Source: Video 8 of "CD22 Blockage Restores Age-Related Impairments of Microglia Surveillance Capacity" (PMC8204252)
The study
The authors use two-photon live imaging of acute mouse brain slices to measure the shape and process movements of microglia, and test how age and a CD22-blocking antibody affect them.

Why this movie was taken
It belongs to the validation of the imaging assay, in which known modulators of microglia are applied to the slice. Here 1 mM ATP is washed in during imaging; no CD22 antibody is involved. Slices are 300 µm thick coronal hippocampal slices from male CX3CR1-GFP reporter mice, in which microglia express GFP (shown in white on black). One microglia is centred in the field, more than 80 µm deep, with neighbours around it. By the general methods, each frame is a maximum projection of a stack reaching about 30 µm above and below the soma, registered in x,y. Single panel; printed clock 0 to 108 min over 37 frames (about 3 min apart if even). A label at upper right gives the phase; the last frame reads "recovery". The exact start of ATP is not given in the text. Scale bar 20 µm.

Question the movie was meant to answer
Do the shape and movement of microglial processes change when ATP is applied and during the later recovery phase, and if so how and when?

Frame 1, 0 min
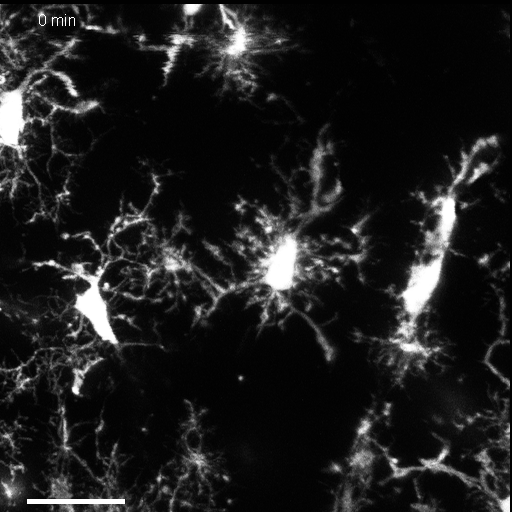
Microglia, the brain's resident immune cells, fill this hippocampal slice, and CX3CR1-driven GFP reveals their somata and arbors; the dark space between them is occupied by unlabelled neurons, astrocytes and vessels. In other work, resting microglia continually extend and retract actin-based processes to survey the tissue. This depends partly on THIK-1 potassium channels, while P2Y12 receptors steer processes toward ATP and ADP leaking from injured cells. Washing in 1 mM ATP floods the slice with that damage signal without a point source. It could therefore drive outgrowth, retraction or loss of direction, and at this dose may also engage P2X7; ectoenzymes will convert some of it to ADP and adenosine.

No phase label is shown yet, so this is probably the baseline. The central microglia is ramified: its compact soma sends out a few thicker processes, some ending in broad or looped tips, with a dense fringe of short, fine branches close to the cell body. Its neighbours vary, from a finely branched cell on one side to an elongated one on the other, perhaps lying along a vessel. Slicing may already have primed these cells, and one frame cannot show how fast their processes move.

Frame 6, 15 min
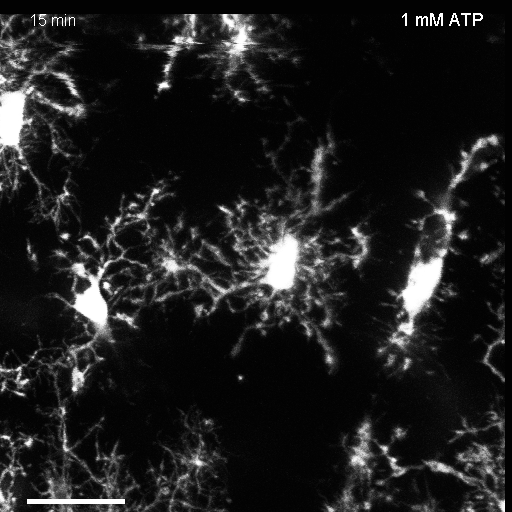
The microglia survey the tissue for about 12 minutes before the ATP label first appears at 15 min, so nearly all the change here is baseline motility and not a response to ATP. The central cell holds its soma still while its arbor remodels. A new process emerges below the soma by about 3 min and lengthens and thickens until about 9 min, the fine fringe spreads and fills in on that side, and the looped tip above is lost. Outgrowth and retraction thus run side by side, as expected of actin-driven surveillance.

The elongated neighbour reshapes as well: its terminal tuft loses its longest side branch, and a dim hollow opens in its body as the cytoplasm above thins, perhaps around a vessel or another cell. Slow drift in depth could contribute to such changes. No collapse or common direction appears in the first labelled frame, which is too early to show ATP's effect, since the nucleotide must still diffuse to cells more than 80 µm deep.

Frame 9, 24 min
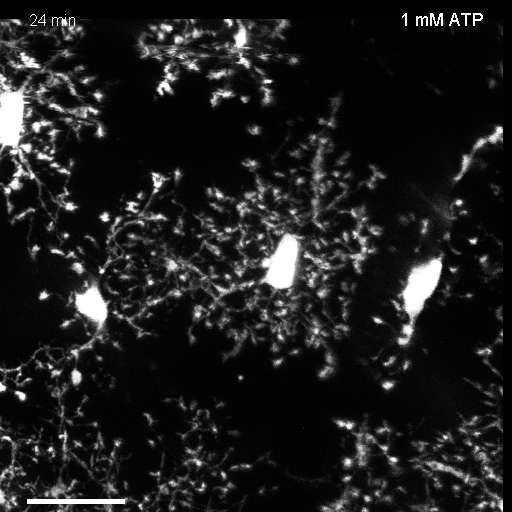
All the microglia respond to ATP almost together, by 18 min, just one frame after the label appeared, so the nucleotide reaches these deep cells quickly. They do not collapse. They exchange fine, hair-like branches for blunt, swollen tips on thin stalks, clearest where the upper-left cell's whisker tufts become bright knobs. Movement rises with the shape change: about a quarter of the bright arbor used to shift position every 3 min, and now about half does, in cells across the field. By 24 min such tips crowd the central cell's arbor, which has filled out around it, including the space above; on the side between its upper process and the elongated neighbour its reach grows from about 18 to 27 µm.

In other work extracellular ATP gives processes bulbous tips through P2Y12, and raised cAMP favours thin filopodia while larger processes retract (PMC7769883). P2Y12 couples to Gi, so lowered cAMP is a plausible link, although raising cAMP with forskolin did not stop ATP-directed movement there. Tips point all around each cell, as expected for a bath without a source. P2X7 could contribute; receptors are not tested here.

The elongated neighbour loses the cytoplasm around its hollow, leaving its upper process apparently cut off. A bridge too thin to detect probably persists, since cytosolic GFP mainly reports volume.

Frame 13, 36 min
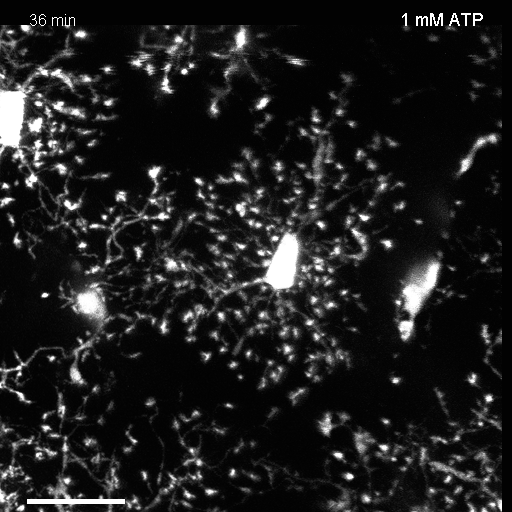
Under sustained ATP, the microglia stay extended and move further into the bulbous-tip state. The central cell's crowded arbor resolves step by step into compact, separate knobs and spreads modestly outward, most clearly below and above a soma that does not move. Stalks between the knobs grow faint, probably because cytoplasm pools at the tips while the stalks thin below detection, so isolated dots need not mean fragmentation.

The tips still turn over. The left neighbour keeps one swollen ending, while the branch beside it forks by 27 min, thins and is gone by 36 min. The upper-left cell's broad, sheet-like process separates into narrower knobbed branches. No tips converge, consistent with ATP arriving everywhere, and much of the gap between these cells stays empty.

The left and elongated neighbours' somata dim and blur by 36 min while the central soma stays sharp, suggesting they are leaving the imaged depth. The elongated cell's earlier apparent loss of cytoplasm may therefore partly reflect drift.

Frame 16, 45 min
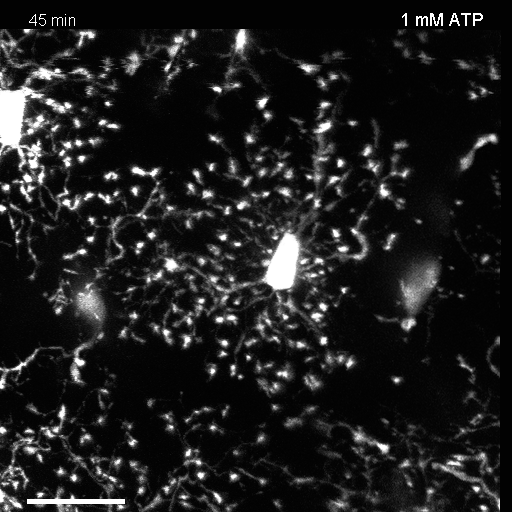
The microglia hold the bulbous-tip state about 30 minutes after the ATP label appeared, so the response has become a sustained one in which tips keep remodelling. One knob at the edge of the empty gap, on a branch between the central and left cells, broadens by 39 min, spreads sideways by 42 min and forms two lobes across its stalk by 45 min. Actin assembly probably splits the tip because no gradient favours one direction. Meanwhile the top cell's knobbed ending fades from the gap as a side branch nearer its base brightens, suggesting growth is redirected, though a depth shift could contribute.

The central cell's soma stays still, and more stalks beneath it become traceable toward the knobs, supporting the earlier view that these are connected tips. Continued P2Y12 signalling, perhaps by ADP formed from ATP, could sustain this state. The left and elongated neighbours' somata blur further, strengthening the case for drift.

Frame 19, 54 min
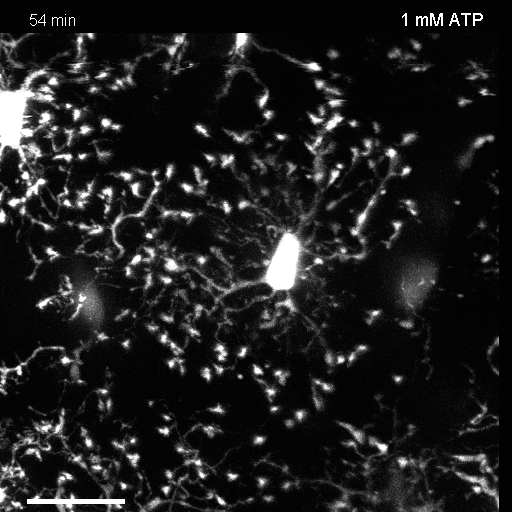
The central microglia, still under ATP, loses its inner bulbous tips while the outer ones persist. Knobs within about 15 µm of its stationary soma fall from roughly 34 to 8 between 45 and 54 min, leaving fine stalks there, while those beyond 20 µm stay near 26 to 31. Tips that can be followed creep outward by only about 0.05 µm per minute, so the arbor's knobbed rim arises mainly because inner knobs thin or retract, with slow outward growth adding to it. Drift in depth may remove some inner knobs too.

Some branches consolidate. On the side facing the elongated neighbour, a hooked process keeps its bend while the thin shaft continuing outward from it thickens from 48 to 54 min, as if cytoplasm moves into a branch that will be kept. The top cell's knobs become visibly joined to it by stalks, further evidence against fragmentation. The two-lobed tip did not become a lasting fork; its bar thins and the knobs around it rearrange, so splitting looks like reversible exploration.

The left neighbour builds a thicker tuft across its blurring soma, so its processes remain active. The large gap stays mostly empty, and no shared direction emerges.

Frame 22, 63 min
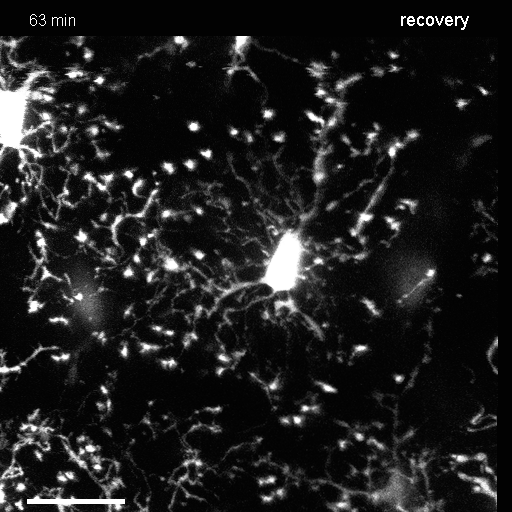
The microglia keep the bulbous form but move less, although ATP is still labelled through 60 min and recovery appears only at 63 min. The share of bright arbor that shifts every 3 min, about half earlier in ATP, falls to about 30% by 60 to 63 min, close to the level before ATP in most regions, and the central cell's knobs now creep at about 0.1 µm per minute, half their earlier speed. Shape and motility therefore part company: swollen tips can be held without the early agitation. Breakdown of ATP by ectoenzymes, receptor desensitisation or tips settling against barriers could each explain this.

The central cell continues to sort its arbor. Inner knobs stay few and more slender stalks become traceable around its still soma, while rounded knobs line up by 57 to 60 min along the edge of the large gap without filling it, perhaps because an unlabelled structure blocks them.

Tips remain exploratory. The left neighbour's tuft breaks up, while a nearby branch lengthens beside it and forks by 63 min. Over the elongated neighbour's soma, a straight, thin shaft ending in one knob emerges, direct evidence for the stalk-and-bulb form. A soma below the central cell brightens, which fits slow depth drift and means some lost knobs may have left the stack.

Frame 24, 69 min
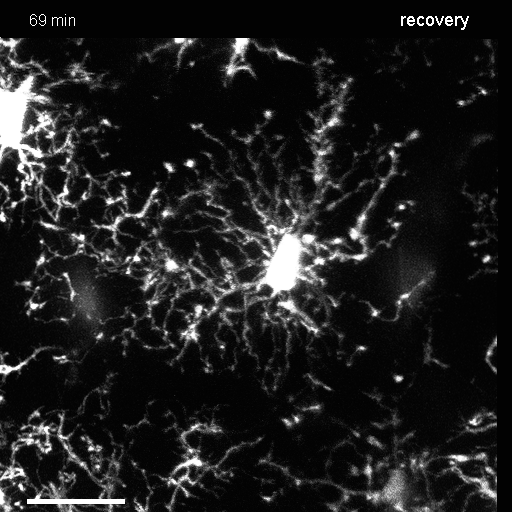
Within 3 to 6 minutes of the recovery label, most of the microglia reverse the ATP shape together, about as fast as they adopted it. By 66 min their bulbs shrink and fine branches appear; by 69 min the central cell has a nearly continuous arbor of slender processes radiating from a still soma, and its upper process bristles with short twigs. New branch signal far outweighs loss, so the emptied zone around the soma refills. The knobs lining the large gap go one after another, leaving two, and the cell whose soma is brightening below the central one still has several, so tips do not all revert at once.

As ATP washes out, P2Y12 signalling probably falls and cAMP may recover, favouring filopodia again, while cytoplasm pooled in bulbs returns to the shafts. Adenosine formed from ATP could contribute; receptors are untested here. An isolated knob near the elongated neighbour becomes visibly joined to its thin shaft by a curved stalk, strong support for connected tips over fragmentation. Because both neighbours' somata stay blurred, refocusing is an unlikely explanation. Some outer knobs below the central cell fade, suggesting partial retraction.

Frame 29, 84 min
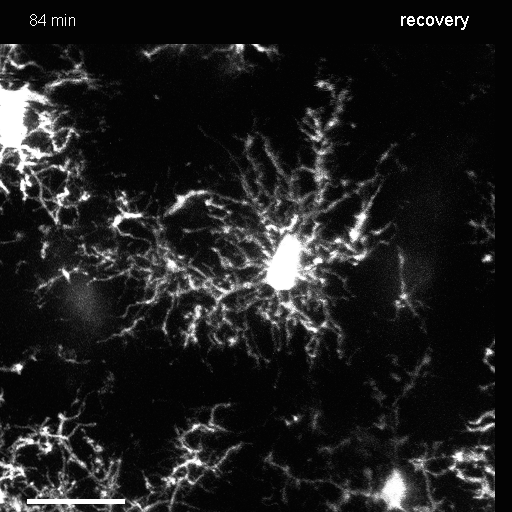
The microglia move past the quick loss of bulbs into a slower phase of retraction and rebuilding. The last knobs lining the large gap disappear one by one by 81 min, and the central cell draws in its far-reaching branches: its longest lower processes shorten, and its reach on the side between its upper process and the elongated neighbour falls from about 30 to 24 µm. This leaves a denser, shorter fringe with a few thicker processes. The cell is ramified again but fills the zone within 15 µm of its soma more than it did before ATP, so it has not simply returned to its baseline form. Falling P2Y12 drive probably ends support for far-reaching tips, so actin growth and retraction return to balance.

Motility continues throughout, at about its pre-ATP level. The central cell builds an arched process, faint at 72 min and thick by 78 to 84 min, around a dark area that may be an unlabelled cell body. The bright branch beside the left neighbour shortens into a hook, while over the elongated neighbour the old shaft shrinks to a small tuft and a new thin process rises by 84 min.

The left neighbour loses many fine branches, but as the lower cell's soma sharpens and the top cell blurs, depth drift could explain part of that loss and of the central cell's added density.

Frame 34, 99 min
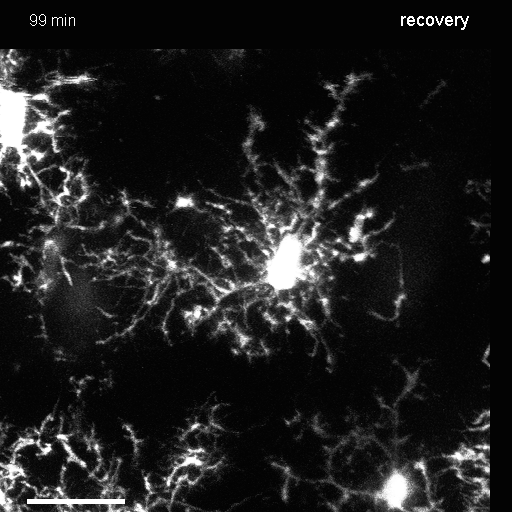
The microglia keep remodelling more than half an hour into recovery, each branch on its own course, as in baseline surveillance. The central cell's arched process does not last. Its shaft thins from 87 min, leaving a bright swelling at the far end on a faint stalk, while the thick shaft facing the elongated neighbour shortens into a compact knob by 99 min. Retracting branches probably gather cytoplasm as actin disassembles, so a bulb need not mean ATP; unlike during ATP, these are few and unsynchronised.

Outgrowth balances these losses. The central cell's upper process bends and extends its tip, and a neighbouring one lengthens into a tufted end by 93 to 99 min. The thin process over the elongated neighbour curves into a hook. The bright hook beside the left neighbour breaks up from 90 min.

The lower cell's fine processes increasingly outline a round dark space, perhaps a neuronal soma being contacted, though continuing depth drift could also reveal existing branches.

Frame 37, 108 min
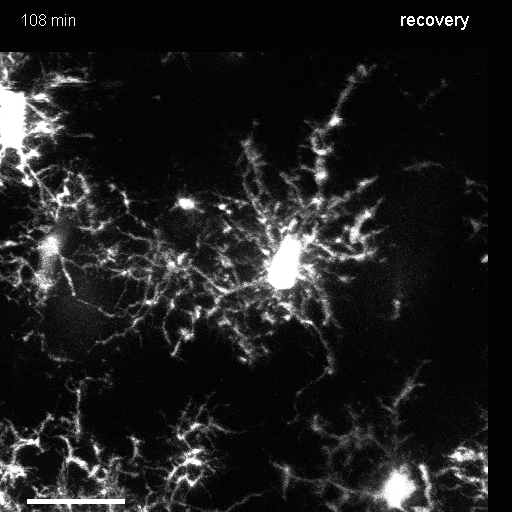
The microglia end the movie still surveying, about 45 minutes after the recovery label, with fine branches reaching out again rather than ATP-style bulbs and turnover near its level before ATP. The central cell's lower process sends a hair-thin filament, faint by 102 to 105 min, deep into the gap toward the lower cell. A swollen cluster between it and the left neighbour extends a knobbed stalk by 102 min that ends in a narrow tip by 108 min. The compact knob facing the elongated neighbour opens into twigs, so that retraction was reversible, probably through renewed actin assembly.

Losses continue: the upper process sheds distal twigs, and the hook over the elongated neighbour shrinks to a remnant. Beside the left neighbour's faded soma, a broad body brightens steadily to 108 min. It is probably another microglial soma brought into the stack by depth drift and not a newly swollen process; a rod-like process leads away from it and appears to meet a thin one from the central arbor by 108 min, though a projection cannot prove contact. The lower cell's outline around the round space blurs, which also fits drift.

ATP's changes in shape and movement thus look largely reversible, though the arbor is not rebuilt branch for branch.

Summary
Microglia survey hippocampal tissue by extending and retracting actin-based processes around stationary somata, and in other work P2Y12 receptors steer these processes toward ATP and ADP. From 0 to about 15 min the ramified central cell gained and lost branches side by side. By 18 min, about 3 min after the ATP label appeared, all in-focus cells exchanged fine branches for bulbous tips on thin stalks and their frame-to-frame turnover roughly doubled. The arbors spread but did not collapse or converge, as expected for a signal without a point source. From 45 to 54 min the central cell lost its inner knobs while the outer ones stayed, leaving slender shafts near the soma, and movement slowed toward its starting level by about 60 min, still under ATP. P2Y12 signalling, perhaps through lowered cAMP, probably favoured the bulbous form, since in other work ATP gives processes such tips through P2Y12 (PMC7769883), but receptors were not tested. Recovery was labelled at 63 min. Bulbs shrank by 66 min and fine branches dominated by 69 min, while the last gap-lining knobs persisted until about 81 min. Individual branches then grew and retracted independently until 108 min.

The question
Yes for shape, and the movie answers this clearly: microglia adopt bulbous tips by 18 min, hold them through about 60 min with some outward extension, and largely reverse between 66 and 69 min. The 0, 36, 54 and 84 min frames show the contrast. Yes for movement too, in this slice: the part of the bright arbor that changes place every 3 min rises from about a quarter to about a half by 18 min, stays high to about 45 min, declines to about 30% by 60 to 63 min before washout, and remains near the pre-ATP level in recovery apart from a small rise as the bulbs revert. Untreated slices filmed for 21 to 27 min in the same study show no such jump. This measures turnover in a projection, where compact bulbs weigh differently from fine branches, so it is not a true speed of each tip. Depth drift, which blurred both neighbouring somata and brought others into view, limits branch-loss estimates. The 108 min cells are ramified but do not match their baseline arbors. This is one slice, without a vehicle control.

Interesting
1. Bulbs last about 45 min under ATP and shrink within minutes of the recovery label, yet movement has already subsided by about 60 min. Holding the bulbous shape may need continuous nucleotide signalling, while the burst of motility adapts or fades as ATP is broken down. Confidence is high for the shape timing, moderate for the early slowing and low for the mechanism. Imaging a cAMP reporter with P2Y12 blockade, stable ATP analogues or adenosine receptor blockers would test it.

2. The knobs come to form a rim (45 to 54 min), mostly because inner ones vanish while outer ones persist and creep outward, yet they cover at most about a tenth of the large gap. Tips may extend until an unlabelled structure or neighbouring territory stops them. Confidence is moderate for the redistribution, because drift contributes, and low for the barrier. Tracking tips in three dimensions with actin, vessel and neuronal labels would help.

3. The central cell fills about 53% of the zone within 15 µm of its soma at 84 min, against 30% at 0 min and 39% at 15 min. ATP may leave a lasting rebound or priming, but the rise before ATP and a changed focal depth could explain much of it. Confidence is low. Longer washout, vehicle controls, volumetric measurement and a second ATP pulse would distinguish these.

